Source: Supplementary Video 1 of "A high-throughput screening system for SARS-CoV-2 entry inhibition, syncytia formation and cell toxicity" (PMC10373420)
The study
The authors build a cell-based imaging assay that can be used at biosafety level 2 to screen compounds against SARS-CoV-2 entry. It uses SiHa cells (human cervical cancer line) stably expressing the receptor human ACE2 and a replication-competent vesicular stomatitis virus carrying SARS-CoV-2 Spike in place of its own glycoprotein.

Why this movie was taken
It is part of the validation of the reporter cells, with virus and no test compound. Cells were incubated with virus for 1 h, then filmed live. Blue is ACE2-Cerulean (mainly membrane), red is H2B-mCherry (nuclei; also used to judge nuclear condensation or fragmentation), green is eGFP made from the virus, the reporter of infection. Four panels: blue top left, green top right, red bottom left, merge bottom right. The printed clock runs from about 0 to 21 h over 22 frames, about 1 h apart; how clock zero relates to virus addition is not stated. Scale bar 50 µm.

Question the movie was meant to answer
Can this virus infect the reporter cells, and if so, when and in which cells does the reporter signal appear, and what do the cells do over time?

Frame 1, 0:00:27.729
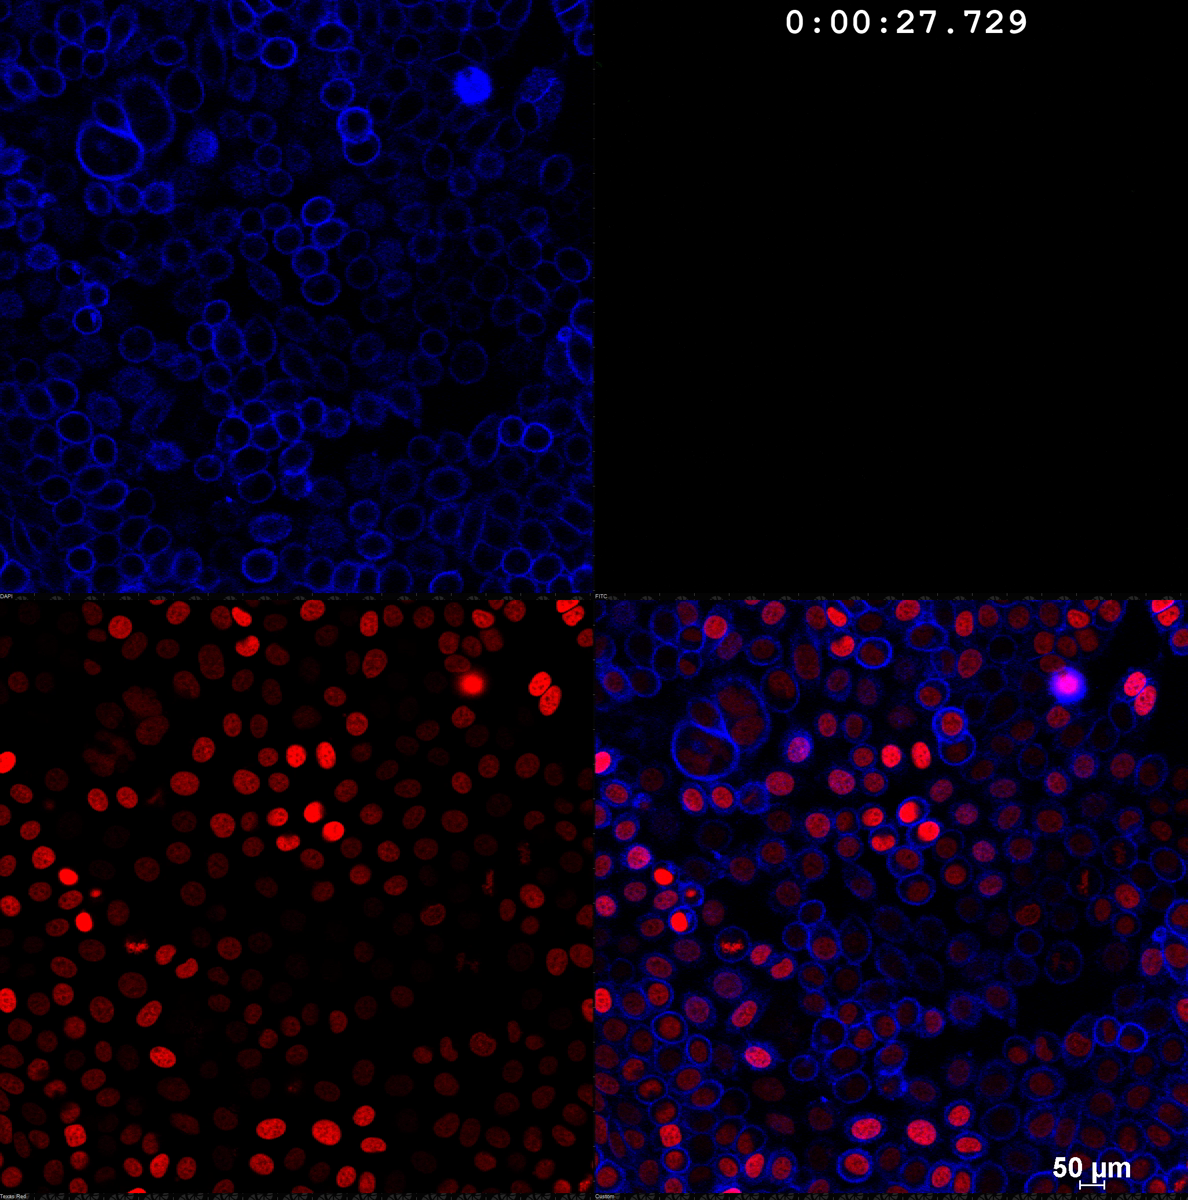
These SiHa cells carry the human receptor ACE2 on their surface, which makes them targets for a vesicular stomatitis virus whose only entry protein is SARS-CoV-2 Spike. From other work, Spike binds ACE2, is cut by host proteases and fuses the viral envelope with a cell membrane, usually in endosomes. The viral polymerase then transcribes the genome in the cytoplasm, so eGFP reports viral gene expression after entry, not binding itself. Newly made Spike can also reach the infected cell's surface and fuse it with ACE2-bearing neighbours into a syncytium. The movie tests whether, when and where these steps occur.

The cells have met virus, but none yet shows detectable eGFP, as expected if viral protein has not accumulated; this cannot tell us which cells have been entered. The layer is nearly confluent and mostly healthy: ACE2-Cerulean outlines separate cells at uneven levels, H2B-mCherry fills mostly smooth, oval nuclei, and a few bar-like chromatin plates show cells dividing. One rounded cell with diffuse ACE2 and a blurred, bright nucleus is probably dying or detached. A few giant cells with dim nuclei already exist; without eGFP, they are more likely polyploid or previously fused cells than products of this infection.

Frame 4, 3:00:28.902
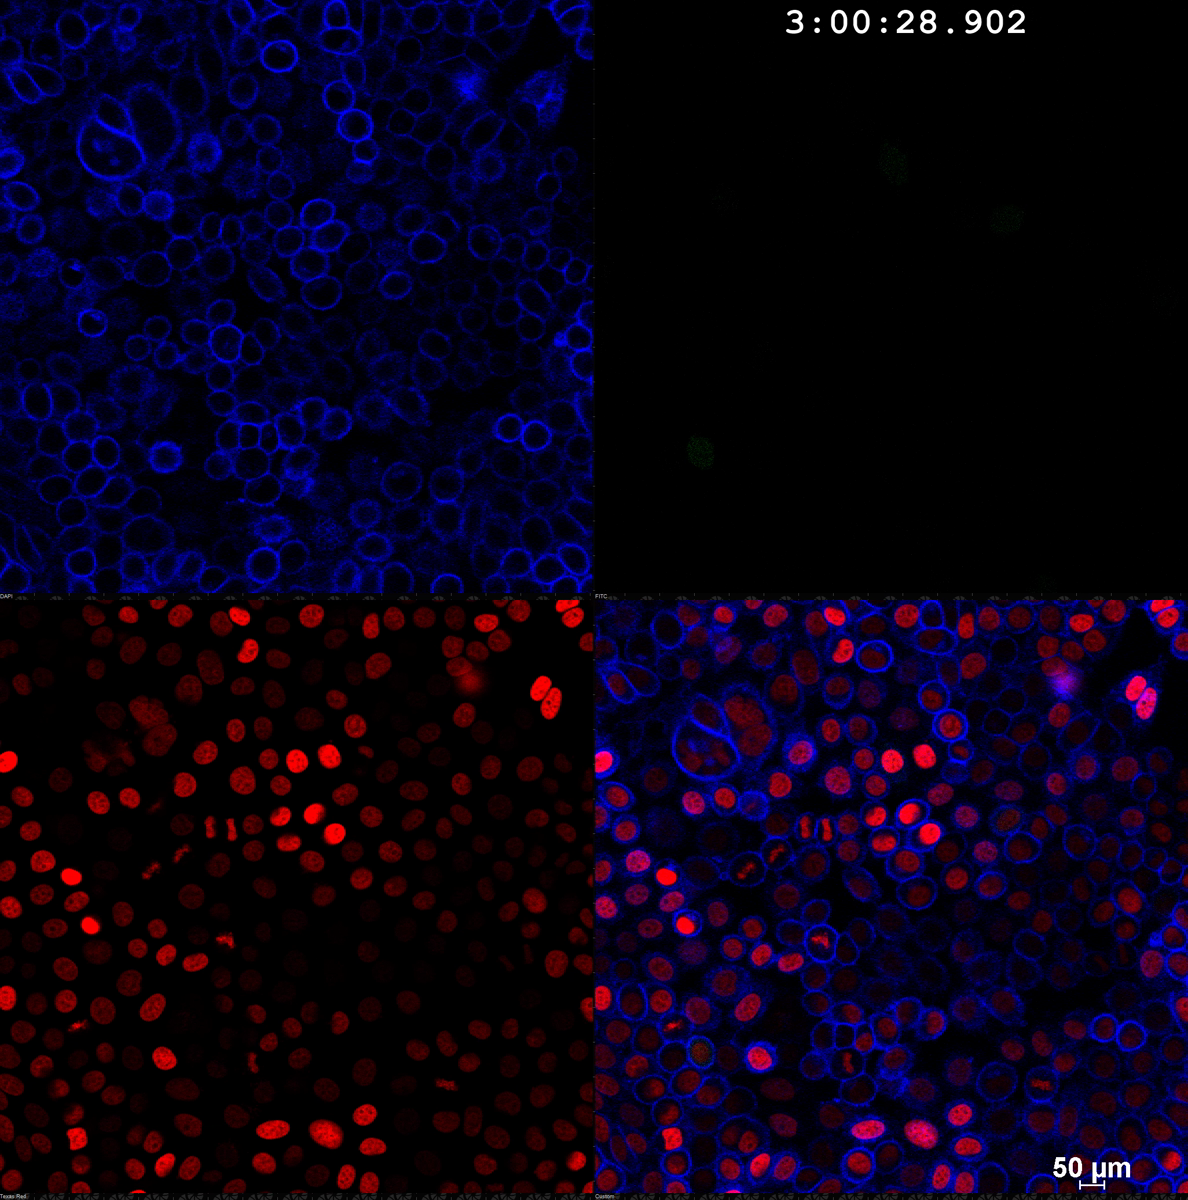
The virus is now being expressed in a few cells: at least three well-separated cells show faint eGFP by 3 h, with no clear signal in the earlier frames. In these cells Spike-mediated entry has probably succeeded and the viral polymerase has made enough mRNA for eGFP to build up and mature. VSV is known to reach this stage within a few hours. Their scatter suggests separate entries from the inoculum rather than spread between neighbours. They are not obviously the cells with the most ACE2, so receptor level alone probably does not set who lights up first. Cells without signal may be uninfected or simply slower.

The layer otherwise keeps proliferating. H2B-mCherry shows several metaphase plates and one pair of separating chromosome sets, so there is no general block to mitosis. ACE2 outlines still divide the cells, and the giant cells have not visibly grown, so there is no sign yet of virus-driven fusion. The probable dying cell is fading, perhaps leaving the focal plane.

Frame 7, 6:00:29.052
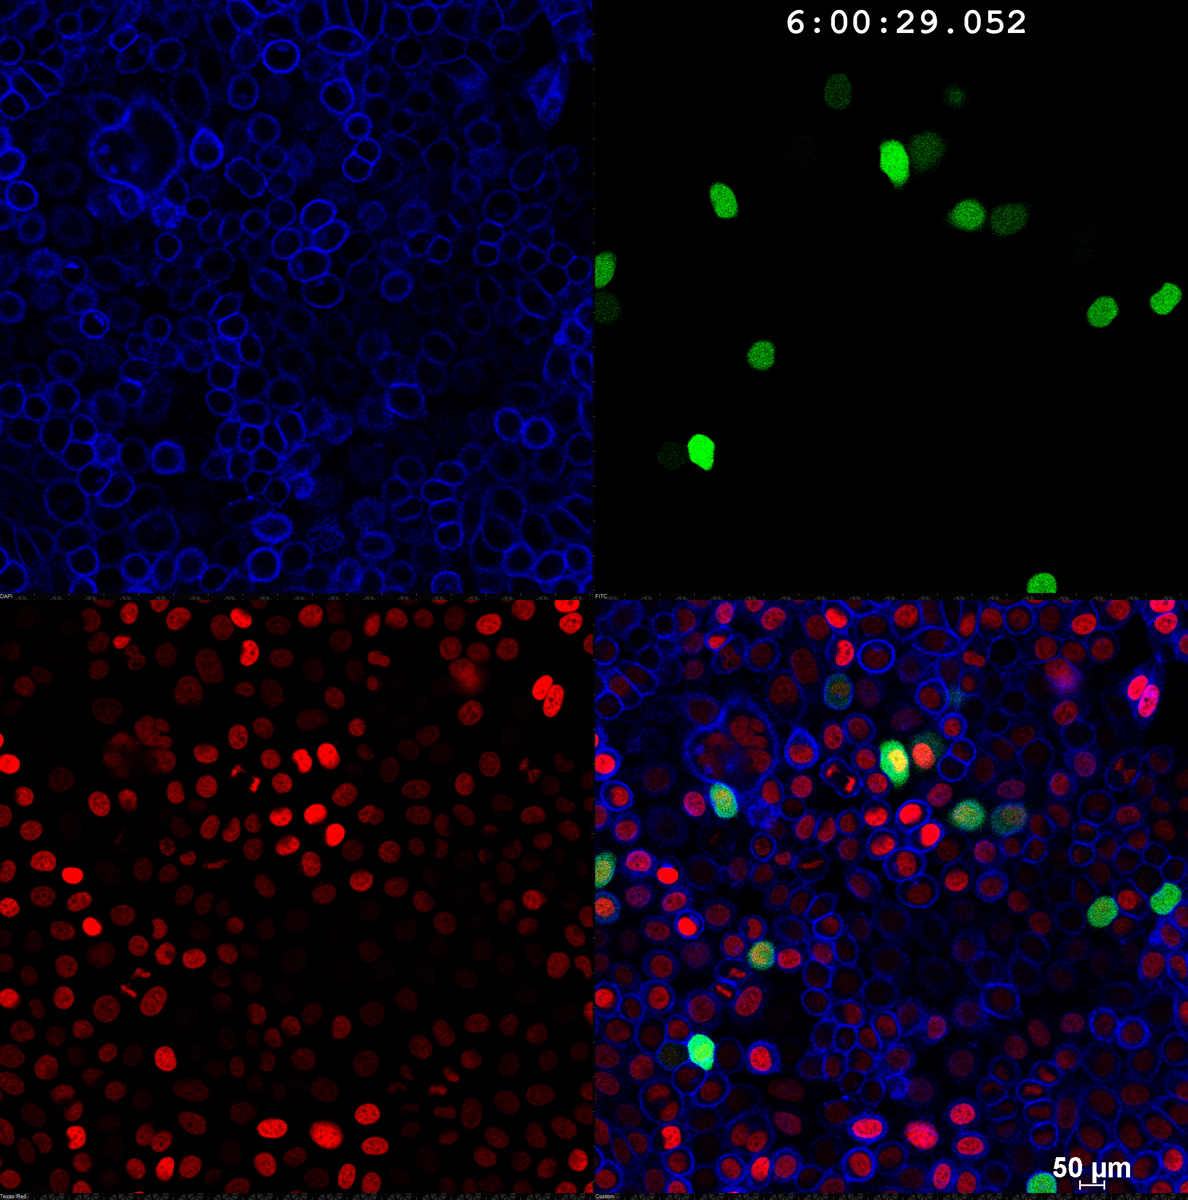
Viral gene expression is now strong in the first infected cells and detectable in more of them: about ten cells clearly carry eGFP by 6 h, with several fainter ones. Two of the first three have become the brightest, while the third stays dim and is overtaken by a neighbour that lit later. Onset and output therefore differ between cells, perhaps through virus dose, polymerase activity or host defences. Scattered new positives still suggest slower primary infections. Faint cells beside bright ones could reflect early spread, but their lasting eGFP differences argue against wide cytoplasmic mixing.

The positive cells mostly remain single, with intact H2B-mCherry nuclei. One cell divides between 3 and 5 h and both sisters then carry equal, barely detectable eGFP, so virus had probably entered the mother and did not stop her mitosis.

The pre-existing giant cell has enlarged by fusion: its internal ACE2 boundary opens between 3 and 4 h, and the nuclei from both sides gather in one cluster. The boundary does not return, so a focus shift is unlikely. Its eGFP stays at background, so viral gene expression in it is not shown; Spike on incoming particles is one possible cause.

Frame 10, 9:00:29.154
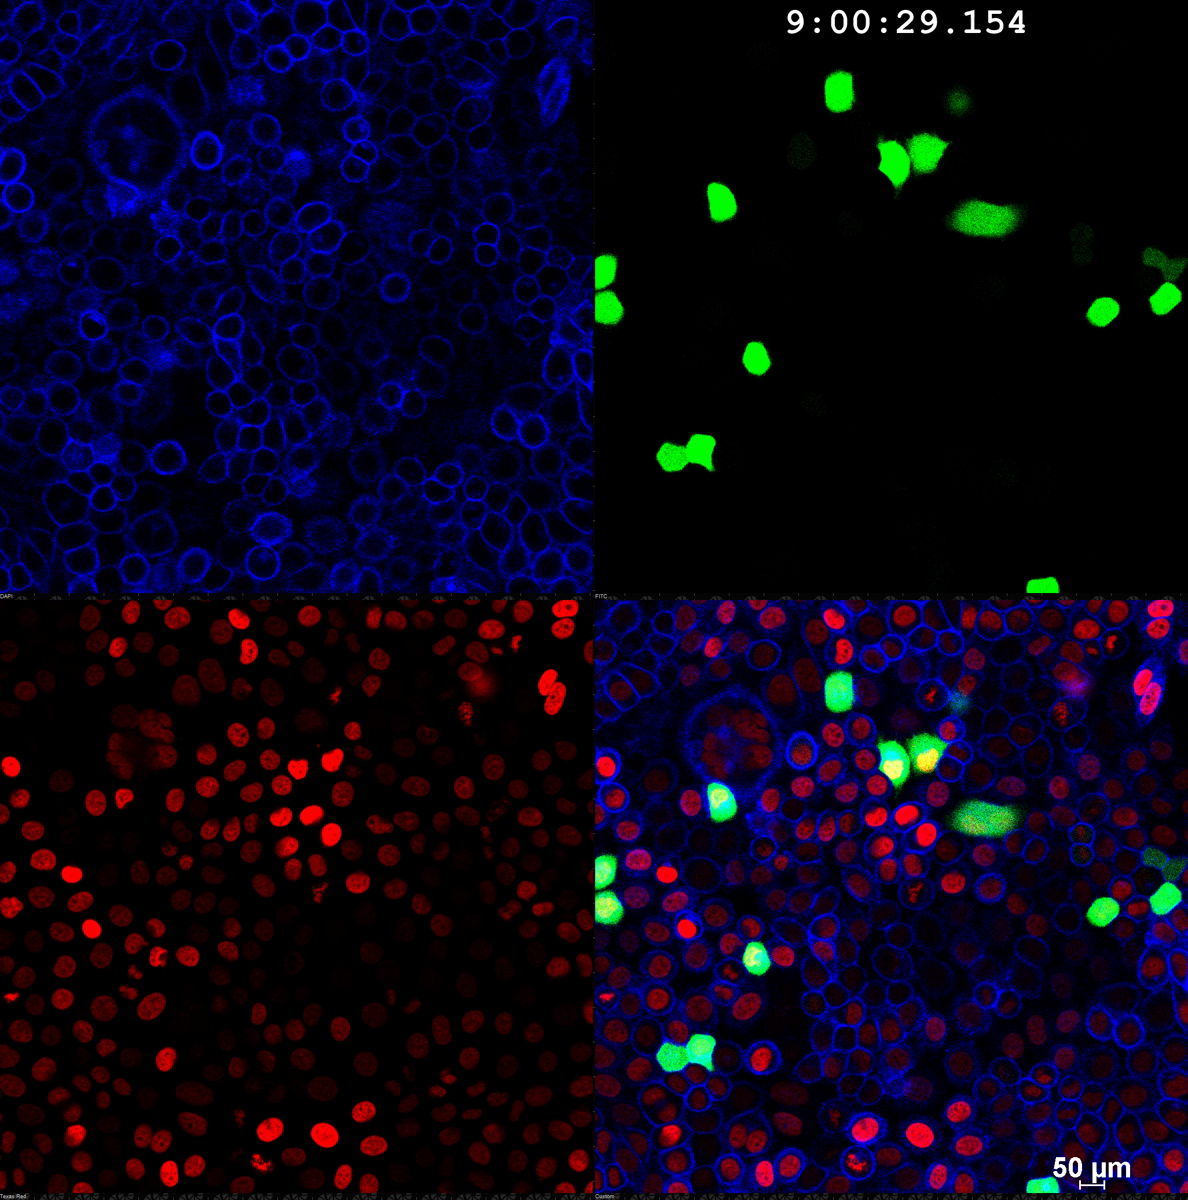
The first virus-driven fusion has now very probably occurred. Two neighbouring infected cells, more than twofold unequal in eGFP at 6 h, become one elongated body with even eGFP by 7 h. It shows no ACE2 boundary inside, and its two H2B-mCherry nuclei, apart at 7 h, touch by 8 h. Newly made Spike at the surface probably bound ACE2 next door and joined the membranes, letting the cytoplasms mix; nuclei are known to clump in the centre of Spike-made syncytia (PMC8104966). Other infected pairs still show a boundary or unequal eGFP, so contact alone has not ensured fusion. The eGFP-negative giant cell also absorbs a small neighbour between 8 and 9 h: their shared ACE2 boundary vanishes and the nucleus joins the cluster.

Viral expression has otherwise climbed steeply, with late starters catching up. New faint positives, including irregular cells touching a bright one, could be slow primary infections or early local spread. Several infected cells have become angular, perhaps from viral disruption of the cytoskeleton, but show no clear nuclear fragmentation. Their diffuse ACE2-Cerulean signal rises too, yet differs about twofold between cells of similar eGFP at 8 h, so bleed-through alone does not explain it; ACE2 internalization is not established either. Uninfected cells still enter mitosis.

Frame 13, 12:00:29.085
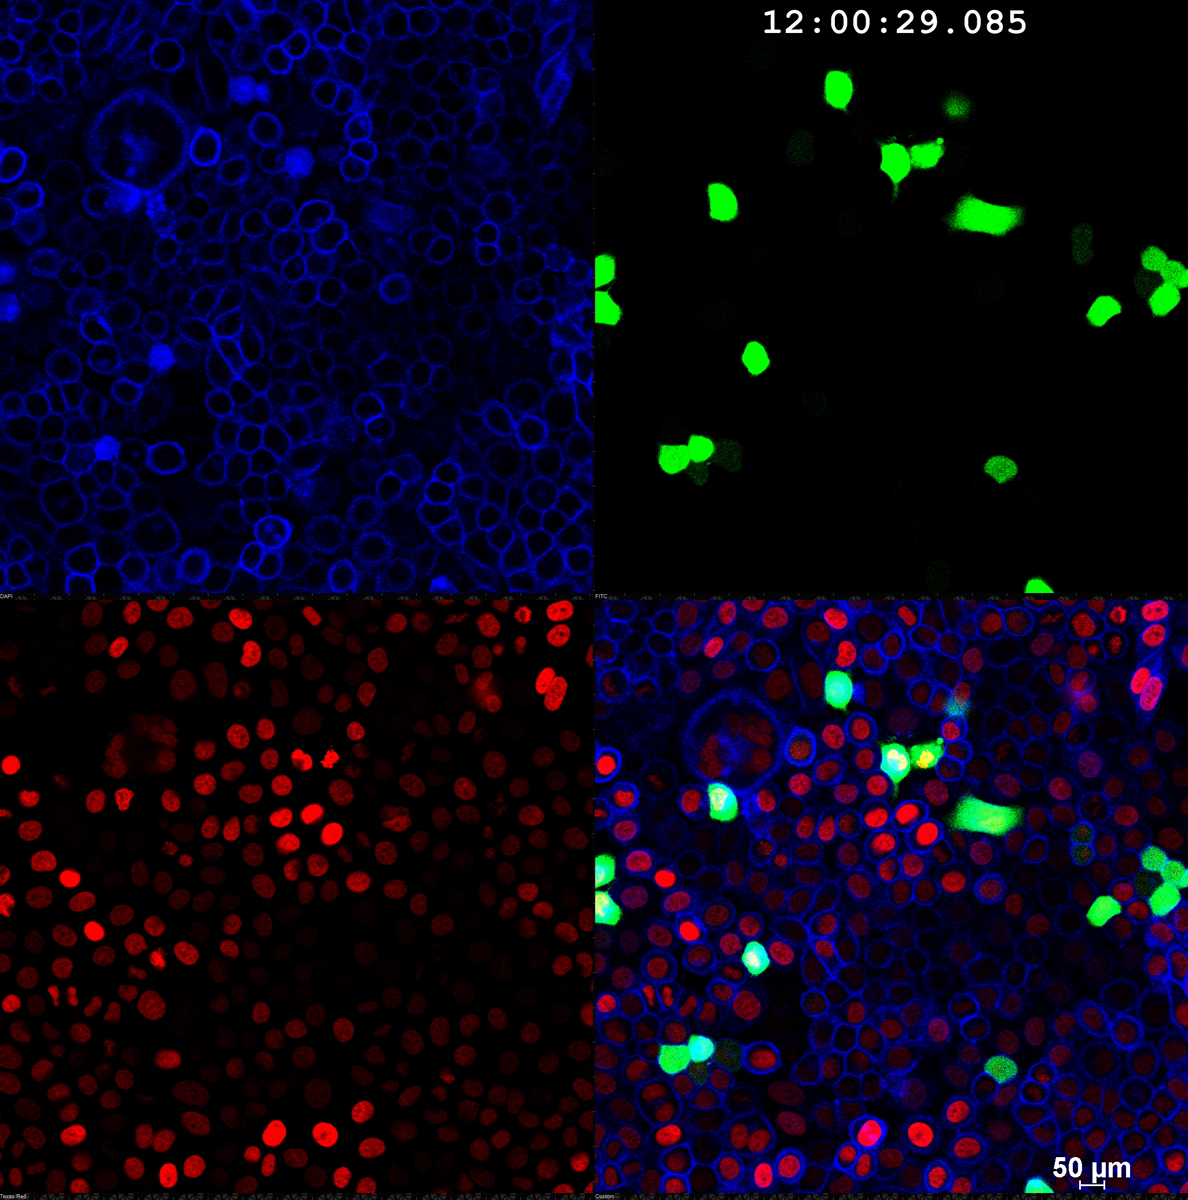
Infection is now damaging some infected cells, while new cells begin expressing viral genes. One cell of the upper infected pair blebs strongly by 11 h, and by 12 h it has shrunk, with small eGFP-filled bodies at its edge and irregular, clumped H2B-mCherry. This resembles apoptosis, which VSV is known to trigger, partly by blocking host mRNA export and protein synthesis. In the lower pair, one partner contracts abruptly between 11 and 12 h; its round nucleus becomes small and irregular in the same hour and its diffuse ACE2 signal concentrates, so it is probably dying too.

Faint eGFP appears in cells touching that lower pair, and the irregular cells in the right-hand cluster become bright. Nine hours after the first signal, a second round of infection from progeny virus is plausible, though slow primary infection remains possible. A new positive cell, faint at 10 h and clear by 12 h, has no infected neighbour, so it fits late entry or virus carried through the medium.

The fused body gains eGFP without clearly recruiting neighbours. Separating chromosome sets show that uninfected cells still divide.

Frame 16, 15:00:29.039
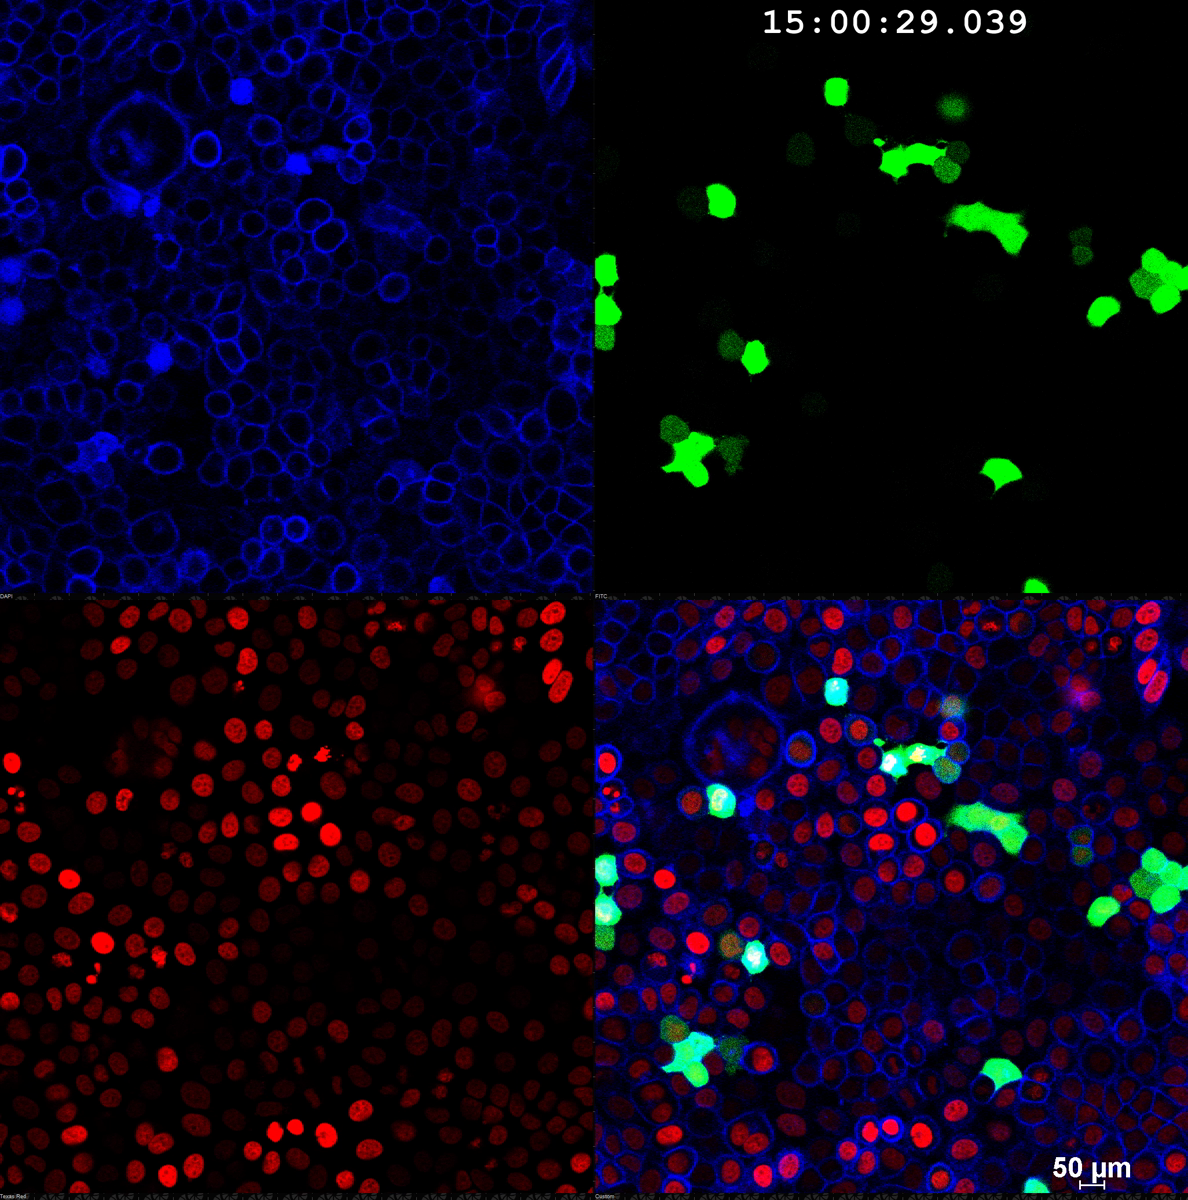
Infection is now spreading outward from established infected cells, by two apparent routes. Most new faint positives touch a bright cell: beside two formerly solitary infected cells, beside the dying upper pair and at the edges of two clusters. Gradual eGFP gain in separate, still outlined cells fits entry by progeny virus, though late primary infection remains possible.

The second route is fusion. Between 14 and 15 h the fused body gains a third partner: a neighbour with no eGFP at 14 h is as bright as the body at 15 h, with its own nucleus in the new lobe and a trace of its ACE2 outline still visible. New viral expression would rarely match that fast, so Spike–ACE2 fusion probably let eGFP flow in. In the lower cluster, the two original partners lose the difference in eGFP and ACE2 that separated them at 14 h and form a star-shaped body, through fusion or collapse; a touching cell that brightens over 3 h keeps its own outline.

Damage advances: the second cell of the upper pair breaks into lobes at 13 h, with a condensed nucleus. Two cells with little or no eGFP enter mitosis at 13 h and have broken chromatin by 15 h, so failed mitosis explains these best, while another uninfected cell completes division.

